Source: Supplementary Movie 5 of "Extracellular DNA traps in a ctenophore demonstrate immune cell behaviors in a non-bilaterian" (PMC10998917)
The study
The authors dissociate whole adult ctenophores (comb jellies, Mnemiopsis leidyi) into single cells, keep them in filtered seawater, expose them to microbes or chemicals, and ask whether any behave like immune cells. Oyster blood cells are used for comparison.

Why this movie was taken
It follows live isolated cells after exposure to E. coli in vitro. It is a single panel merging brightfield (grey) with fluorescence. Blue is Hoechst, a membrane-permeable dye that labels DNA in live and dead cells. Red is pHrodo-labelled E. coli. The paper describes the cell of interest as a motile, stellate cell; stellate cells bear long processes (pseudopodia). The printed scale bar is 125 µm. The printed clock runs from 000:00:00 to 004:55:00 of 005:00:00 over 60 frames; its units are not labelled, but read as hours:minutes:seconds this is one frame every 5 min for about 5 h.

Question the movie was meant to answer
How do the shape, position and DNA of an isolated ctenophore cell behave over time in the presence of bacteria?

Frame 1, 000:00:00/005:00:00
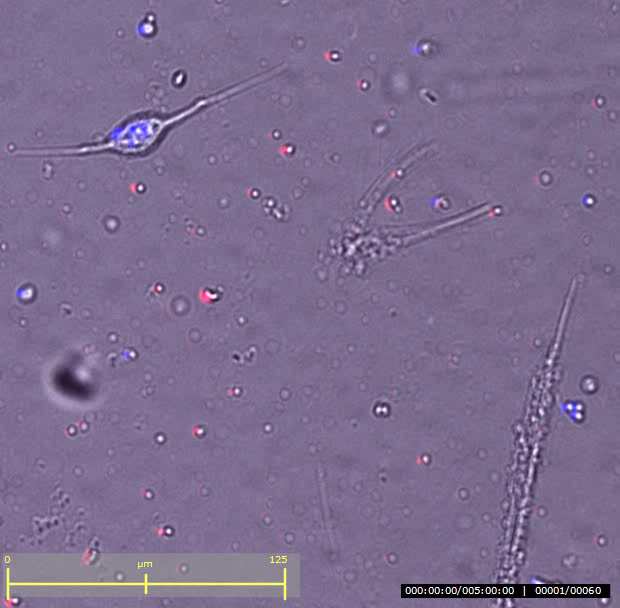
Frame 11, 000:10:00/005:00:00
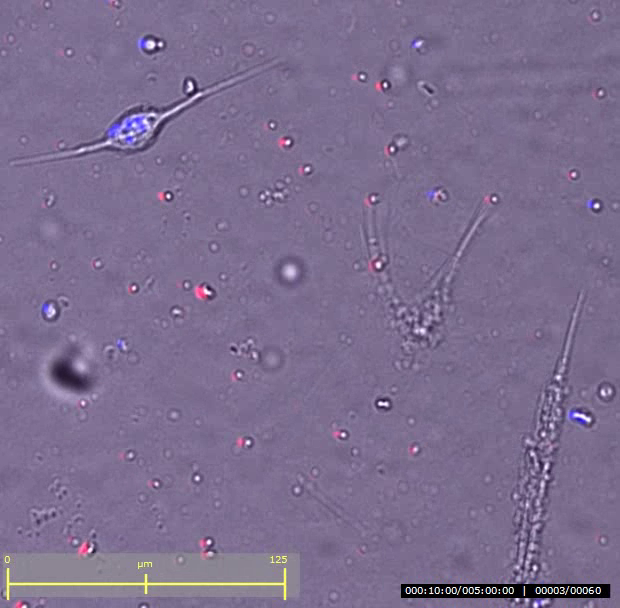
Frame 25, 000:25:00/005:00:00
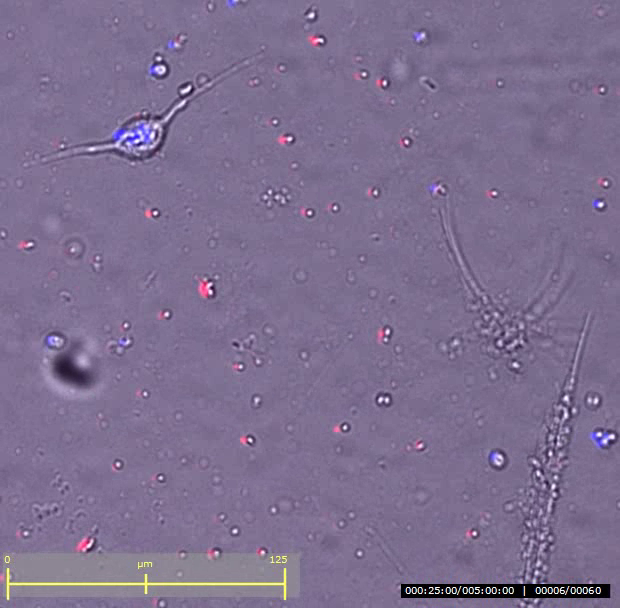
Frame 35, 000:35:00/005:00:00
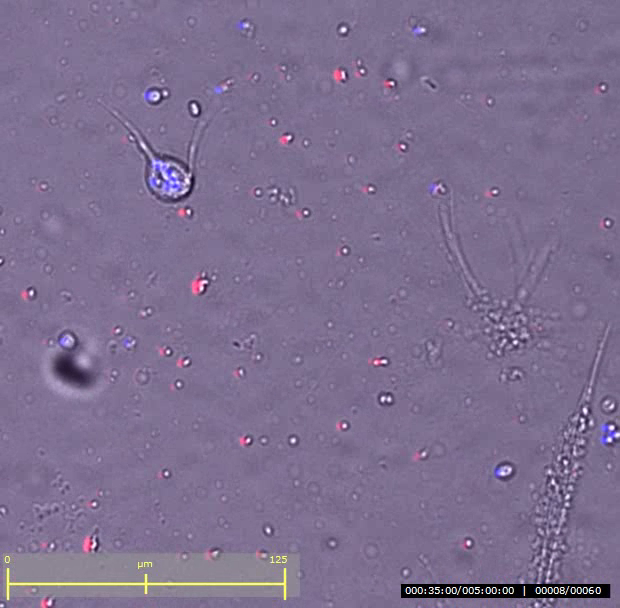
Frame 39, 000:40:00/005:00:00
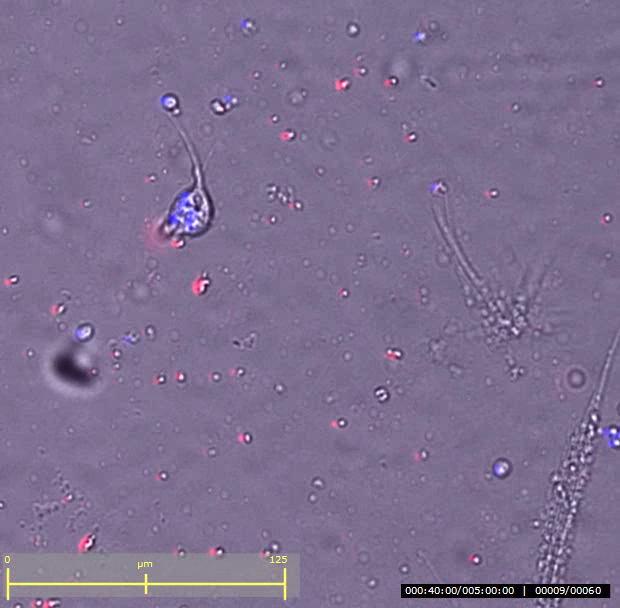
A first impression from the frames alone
Free cells and fragments share a long-term drift direction, which the stellate cell's 60 µm journey also follows. Frames: followed over hours, several small Hoechst-positive cells move in halting steps along roughly one diagonal. One starts beside the stellate cell and ends more than 200 µm away past its remains. The branched fragment leaves toward the same side. The stellate cell's travel from 0:25 to 0:45 and its later drift follow this direction. Its processes trail on the upstream side during the early move, as expected if the body is carried and the tips drag. Over single 5-minute steps particles seemed to move in mixed directions, so the shared trend is easy to miss. Inference: slow flow, convection or a tilted plate could drive all of it, with intermittent sticking causing the stops. Active crawling in the same direction remains possible.

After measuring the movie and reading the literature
Drift may carry the "moving" stellate cell
In this one movie all eight loose cells or clumps that could be followed drift the same way, and the single star-shaped cell shifts that way in three bursts, the last continuing after it has burst, so its travel may be largely passive, although it moved faster than its loose neighbours and this was not tested directly.

The decisive tests, beads and an actin inhibitor in a levelled, sealed well, cannot be run on these files. One available test went against simple carriage: the stellate cell moved faster than loose cells during each of its three bursts. The conclusion is therefore limited to one cell in one movie.

What is seen. The file contains 60 separate images. All eight mobile blue objects followed for at least 11 steps head to the lower right, mean 43 degrees, resultant 0.987. Stuck objects move slightly upward, so the stage is not the cause. The small cells' stop-and-go steps are mostly what Brownian motion on a steady drift would give, about 4 um per axis without memory; two fast cells scatter more. Neighbours share a mean direction, not moment-to-moment changes.

The stellate cell is parked for most of five hours and leaves in three bursts: 57 um from 0:25 at 54 degrees, 42 um from 2:25 at 41 degrees, and about 35 um from 3:15 at 24 then 51 degrees. In the first the processes trail and shorten; none leads in any burst. In the last, the cell is whole at 3:15 and burst at 3:20, yet its remains shift about 13 um further by 3:25. Remains are unlikely to crawl.

What is inferred. Carriage by drift after loss of hold is the best single account, about 65%. Against it, the cell moved 14.3 um per 5 min when free cells moved 4.0, 10.4 when they moved 6.6, and 21.7 then 13.7 when the three still tracked moved 2.1 and 1.5, in other directions. Greater carriage of larger bodies could explain this but is untested. Crawling or contraction may have contributed. Flow and tilt cannot be separated.

Stellate cells can crawl. In Movie 2 one covers about 31 um in a minute past fixed debris, and in Movie 1 one travels about 69 um unlike its surroundings, by eye. The paper's general claim of motility stands; only Movie 5's travel is doubtful as evidence for it.

The passages read, the supplement text and Figs 1 and 2 mention no drift, and Fig. 1G's crops follow the cell. Drift that mimics immune-cell migration is a known artefact with a known remedy (PMC4334969). The drift is real but ordinary, and what remains is a weak lead on stepwise loss of grip.

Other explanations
1. Active crawling along the drift by chance or by orientation, about 20%, chiefly bursts 1 and 2. For: faster than the free cells; stellate cells crawl elsewhere. Movie 2: about 31 um in 1 min past fixed debris with a leading process (by eye). Movie 1: about 69 um in about 10 min up-left while most of 22 tracked surrounding features shift a few um right (cell by eye). Against: no leading process in 3 of 3 bursts, alignment of 3 of 3, and movement of the remains. Speed does not decide: the fastest Movie 5 step (about 4.3 um/min) is well below Movie 2 but not far below Movie 1 (about 7 um/min).
2. Contraction or rupture recoil (process retraction in burst 1, spreading of contents in burst 3), about 10% as the main cause. For: timing, and remains faster than neighbours. Against: burst 2 has neither a process nor rupture.
3. Shared chemotaxis of live cells, about 4%. Against: the fragment and the remains go the same way; bright specks (ensemble peak 3.1,2.7 um) and red particles (excess centroid 2.1,1.7 um) lean the same way, but weakly and mixed with static ones.
4. Stage or image drift, below 1%: stuck objects move the other way, by about 13 um.

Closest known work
Nearest opened: PMC4334969 (passages). It says global drift from fluid flow or sample movement can make immune cells look more mobile or directed, and corrects it with passive particles. Same principle; it concerns mouse T cells in lymph node. What is left as new is only the application to this movie and the motion of ruptured remains in one cell.
PMC10998917 (source, opened): same cell and movie; treats it as motile, no drift reported in what was read.
PMC3118187 (opened, passages): chamber plugged to prevent evaporation-driven flow; same class of cause, no ctenophore cells.
PMC10418979 (opened, passages): stages of NETosis in neutrophils; the passages read do not report release from the surface and carriage.
PMC7132277 could not be opened. PMC7502743 was seen only as a search result: a lead on early actin disassembly, not a test. Searches on ctenophore cells showed no report of such drift.

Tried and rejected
Shared step-by-step motion: mostly absent; A-C r 0.29 (p 0.012) and D-F r 0.24 (p 0.016) are unremarkable among some 30 pairs. Free-cell speed and direction during each burst: slower than the stellate cell in 3 of 3, direction not matched in the rupture burst. Stage drift: rejected; the out-of-focus dark blob also moves up by about 25 px, agreeing with upward image drift. Phase-correlation registration failed on a software argument, so stuck objects were used. Automatic tracking of the stellate cells in Movies 1 and 2 jumped between objects and was discarded for by-eye positions. Ensemble displacement of red bacteria is dominated by stuck ones, with a weak tail in the drift direction. A size-speed law was not tested; E (2.6 um per 5 min) and G, H (11-12) differ widely, so drift speed is not uniform.

